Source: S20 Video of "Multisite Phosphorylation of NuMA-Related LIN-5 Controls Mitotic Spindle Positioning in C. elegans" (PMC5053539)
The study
The authors change individual phosphorylated residues of LIN-5, the C. elegans relative of NuMA, by CRISPR/Cas9 and test what this does to spindles and to the motor protein dynein in early embryos.

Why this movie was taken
It is one of a set comparing meiotic embryos with different forms of LIN-5. Here threonines 168 and 181 are replaced by aspartic acid, intended to mimic phosphorylation. The mothers carried this mutant copy over an egfp::lin-5 copy and were injected with dsRNA against egfp, to remove the tagged functional LIN-5 and leave the mutant form. The single grey channel shows mCherry::DHC-1, the tagged dynein heavy chain. The strain also carries GFP::tubulin, which is not shown in this file. Live wide-field imaging of a dissected embryo, 100x lens, unprocessed images, 10 s between frames, 20 frames (about 3 min). Anterior is to the left. The black corners lie outside the image area. No clock or scale bar is visible in the frames supplied.

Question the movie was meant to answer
Where is dynein in relation to the meiotic spindle in this mutant, and does its distribution change over time?

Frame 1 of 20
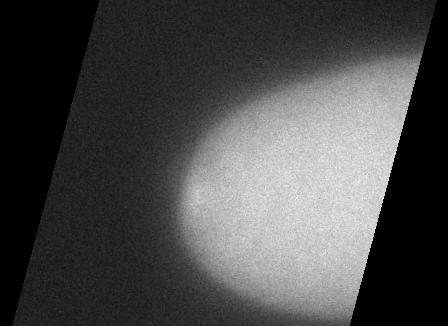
The anterior half of a fertilised C. elegans embryo is in view, and its dynein is mostly dispersed through the cytoplasm: mCherry::DHC-1 fills the cell almost evenly, with only a faint, diffuse enrichment just beneath the anterior tip, about 15% above cytoplasm at the same depth. The companion tubulin recording of this embryo places the meiotic spindle exactly there, elongated along the cortex, so the patch is dynein on or closely around a spindle that has not rotated.

From other work, this spindle forms without centrosomes. Dynein is weak on it at first, then becomes strongly enriched at its poles in early anaphase, around the time the spindle shortens and turns end-on to the cortex so that one chromosome set can be discarded in a small polar body; LIN-5, itself placed by ASPM-1, targets dynein to the poles (PMC8963883). Kinase and phosphatase activity could set when this happens.

The experiment asks whether LIN-5 with aspartates at 168 and 181, intended to mimic constant phosphorylation, still supports that recruitment once RNAi has removed the tagged functional copy. At this moment dynein marks no pair of poles. Without a chromosome marker the exact meiotic stage cannot be assigned, but a long, cortex-parallel spindle fits a stage before anaphase rotation.

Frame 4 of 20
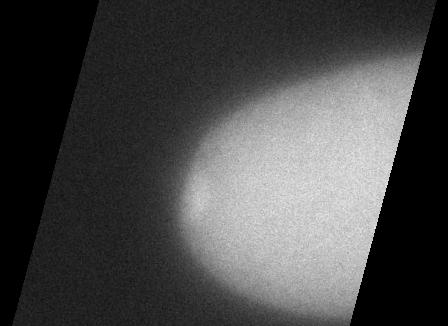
Over these 30 seconds, dynein remains on the spindle beneath the anterior tip, and the enriched zone becomes modestly clearer and broader, rising from about 15% to 18% above neighbouring cytoplasm. It now stands out as a diffuse patch about twice as long along the cortex as it is deep, much like the spindle in the companion tubulin recording. The patch's shape is therefore the spindle's own, still lying parallel to the cortex.

The clearer patch could mean that more dynein is binding spindle microtubules or associated proteins, drawing on the large cytoplasmic pool. However, tubulin brightens slightly too, so a spindle drifting into focus would look the same, and recruitment is not established. The signal has not resolved into two foci, and its strongest part is the middle of the spindle rather than its ends, so dynein shows no pole accumulation yet. This short interval cannot distinguish a pre-anaphase spindle from a failure of mutant LIN-5 to bring dynein to the poles.

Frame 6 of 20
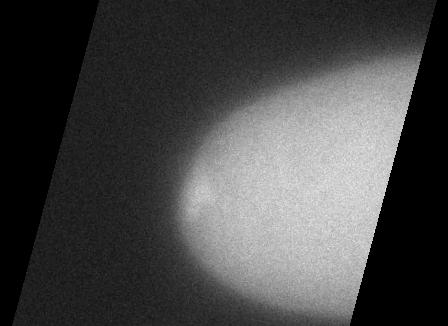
Dynein stays enriched at the same site beneath the anterior cortex, but over these 20 seconds its distribution within the patch becomes less even. The mCherry::DHC-1 signal now runs slightly obliquely, with a stronger part deeper in the cytoplasm and a weaker extension back along the cortex toward the tip.

The whole spindle is tilting rather than dynein choosing one end: the companion tubulin recording shows the spindle slanted the same way in these frames, by several degrees, with its length little changed. A tilt this small is well short of the end-on turn of anaphase and could be ordinary rocking of a spindle held loosely at the cortex. The uneven brightness within the patch is close to the noise, so it is poor evidence for gathering at one pole. Dynein has not formed two compact foci, and its overall enrichment has barely risen, so neither pole recruitment nor sustained rotation by mutant LIN-5 is established. Most dynein remains dispersed in the cytoplasm.

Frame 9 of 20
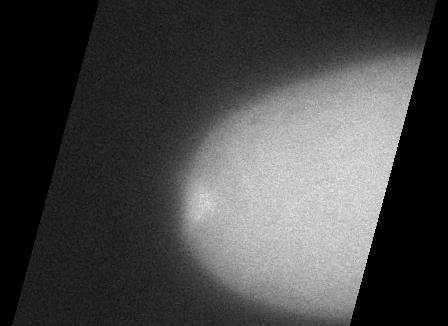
Dynein is now more concentrated on the spindle. Over these 30 seconds the mCherry::DHC-1 patch first softens, then tightens into a shorter, rounder cluster just beneath the anterior cortex, reaching about 27% above neighbouring cytoplasm, against 19% at the start. Because this compact form holds over the last two frames, it is more convincing than the earlier fluctuations.

The companion tubulin recording shows the spindle itself shortening a little over the same frames, by roughly a tenth, and becoming brighter. The change is thus at least partly a spindle drawing together with dynein on it, although both signals could also gain from better focus. In normal meiosis shortening precedes anaphase.

This enrichment does not by itself show that the aspartate form of LIN-5 works. In the companion movie of a LIN-5-depleted embryo, dynein forms an equally clear diffuse cluster on the spindle, so the diffuse pool probably does not depend on LIN-5. The informative event would be dynein gathering at the poles, and two poles are still not resolved.

The tilt noted earlier has relaxed, so it was not the start of rotation.

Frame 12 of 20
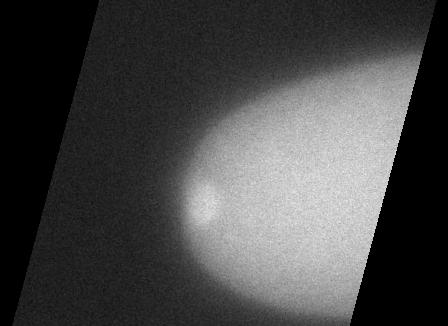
Dynein keeps building up on the spindle, though gently: over these 30 seconds the mCherry::DHC-1 cluster becomes slightly brighter and fills out, mostly in depth, into a broader, more even oval with a clearer inner border against the cytoplasm. The larger area holds over the last two frames, so net recruitment from the cytoplasmic pool is more likely than flicker, although a spindle settling into focus could contribute.

The companion tubulin recording shows that the spindle tilts again briefly, returns to lying along the cortex, and undergoes little further net shortening. The growth of the dynein oval therefore goes beyond the change in the spindle's outline. Dynein appears to be spread over and closely around the whole structure, as it might by binding along the microtubules: its signal is nearly flat from one end of the spindle to the other, with no bright caps.

Because a diffuse cluster like this also forms in the companion LIN-5-depleted embryo, this build-up says little about the aspartate form. The spindle still lies along the cortex, so rotation is not evident.

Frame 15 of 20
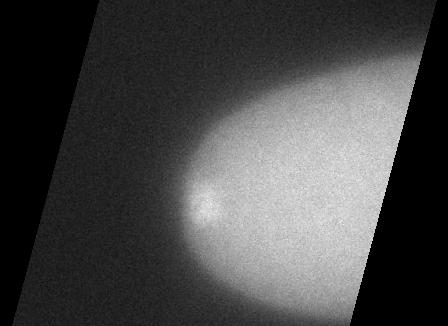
The spindle shortens and rounds while dynein reaches its highest level on it so far. Over these 30 seconds the mCherry::DHC-1 cluster holds its place beneath the anterior cortex and strengthens to about a third above neighbouring cytoplasm, while losing some of its elongation. In the companion tubulin recording the spindle contracts along its length by about a tenth and becomes nearly round, with brighter microtubules, as expected of a spindle moving toward anaphase.

The dynein cluster does not shrink with it and now reaches somewhat beyond the spindle's ends as a soft halo. Some dynein may be held around the spindle rather than on its microtubules, though blur from the thick cytoplasm makes this tentative.

No axis pointing into the cytoplasm appears in either signal, so the rounding comes from shortening rather than from an evident end-on turn. Dynein is brightest near the spindle's centre and makes no caps at its ends. That is notable because in the companion wild-type movie dynein forms sharp bright caps at both poles before the spindle turns, under the same kind of imaging, so blur alone should not hide such caps here.

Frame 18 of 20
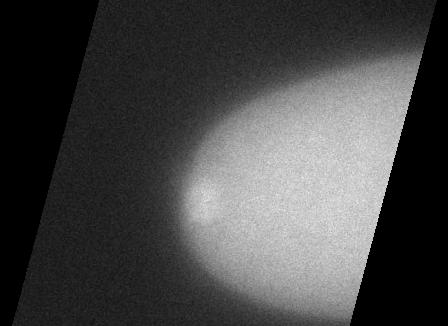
Dynein begins to weaken on the spindle without ever tightening into poles. The mCherry::DHC-1 cluster stays strong for the first two of these frames, at about 30% above neighbouring cytoplasm, then drops to about 24% in the last, and its border with the cytoplasm blurs.

The companion tubulin recording separates two explanations. Over the same frames the spindle stays bright, well defined and almost round, and shortens slightly further, so it has not slipped out of focus; dynein itself is probably leaving the structure for the cytoplasmic pool. One frame is still thin evidence for a lasting loss. Bleaching is unlikely, because the surrounding cytoplasm does not dim.

The dynein cluster looks oval again and lies along the cortex, but the spindle does not lengthen. The oval is dynein extending past the ends of a shortened spindle, not a reversal of shortening. A spindle this short would, in the companion wild-type embryo, be expected to gain bright dynein caps soon; here dynein is fading instead, with no caps and no end-on turn.

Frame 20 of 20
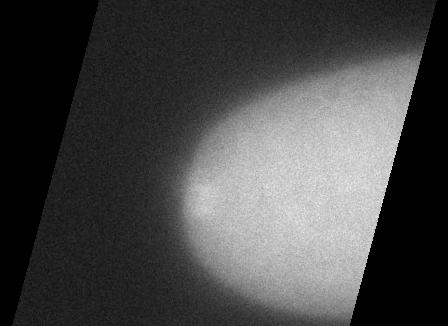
Dynein continues to leave the spindle. Over these 20 seconds the mCherry::DHC-1 cluster looks tighter for one frame, with hardly any gain in strength, then ends fainter beneath the anterior cortex, at about 19% above neighbouring cytoplasm, much as it began. With the drop noted last time, this makes a decline over about 30 seconds rather than a passing flicker. Bleaching and focus are unlikely causes: the surrounding cytoplasm does not dim, and in the companion tubulin recording the spindle stays bright while rounding further, to about two thirds of its starting length.

Across the movie, dynein stays diffusely on and around the spindle, rises to a peak around 130 to 160 s as the spindle shortens, then falls, without forming caps at two poles and without an evident end-on turn. The companion wild-type embryo does form caps, which then turn with the spindle. The LIN-5-depleted embryo forms only a diffuse cluster that later fades, and this embryo looks more like that one. LIN-5 with the two aspartates may therefore fail to bring dynein to the poles, but this is one embryo and the movie may stop before late recruitment.

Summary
In the C. elegans oocyte, a meiotic spindle without centrosomes sits near the cortex. From other work, it shortens and turns end-on around anaphase, while LIN-5, placed by ASPM-1, brings dynein to its poles (PMC8963883). Here most mCherry::DHC-1 stays dispersed in the cytoplasm, while a minority collects at one site beneath the anterior cortex. The companion tubulin recording of the same embryo shows that this site is the spindle, lying along the cortex.

Dynein is about 15% above neighbouring cytoplasm at 0 s and little more at 50 s, when the spindle tilts briefly. It becomes more compact and brighter by 80 s, broadens by 110 s, and peaks at about a third above cytoplasm around 130 to 160 s. It then falls, to about 19% at 190 s. Meanwhile the spindle shortens by about a third and becomes nearly round, and its tubulin stays bright while dynein declines. Dynein never forms caps at two poles, and no end-on turn appears; chromosome separation cannot be judged.

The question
Dynein occupies a single diffuse cluster over the whole spindle, later reaching slightly beyond its ends, and its distribution does change over time. The rise could owe something to focus, because tubulin brightens with it. The late fall probably reflects release, because tubulin does not fall and the cytoplasm does not dim.

Pole accumulation is not seen. Blur is a weak excuse, since the companion wild-type movie resolves two bright dynein caps that then turn with the spindle. A diffuse cluster that later fades also forms in the LIN-5-depleted embryo, so the enrichment here does not show that the aspartate form is active. The simplest reading is that this form does not support dynein at the poles, at least within this movie. It rests on one embryo of each kind, and more embryos followed through anaphase are needed to settle it.

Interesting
1. The dynein cluster lies slightly deeper from about 110 to 150 s than at the start, and partly returns by the end. The spindle moves the same way in tubulin, while the edge of the embryo stays nearly still. Some of the shift comes from the spindle widening, so loosening from the cortex is only a guess; z-stacks with a membrane marker would test it.

2. Dynein stays spread over a zone as long as the original spindle while the spindle shortens inside it. It may be held by material around the spindle, such as membranes. Confidence is low to moderate, because haze softens the border; confocal imaging with a membrane marker would test it.

3. No distinct dynein rim appears along the visible cortex, although in mitotic embryos LIN-5 helps recruit dynein there. Cortical recruitment may still be inactive in meiosis, even with these aspartates. Confidence is low to moderate, because haze could hide a thin rim; confocal or TIRF imaging of the same embryos through meiosis and mitosis would test it.

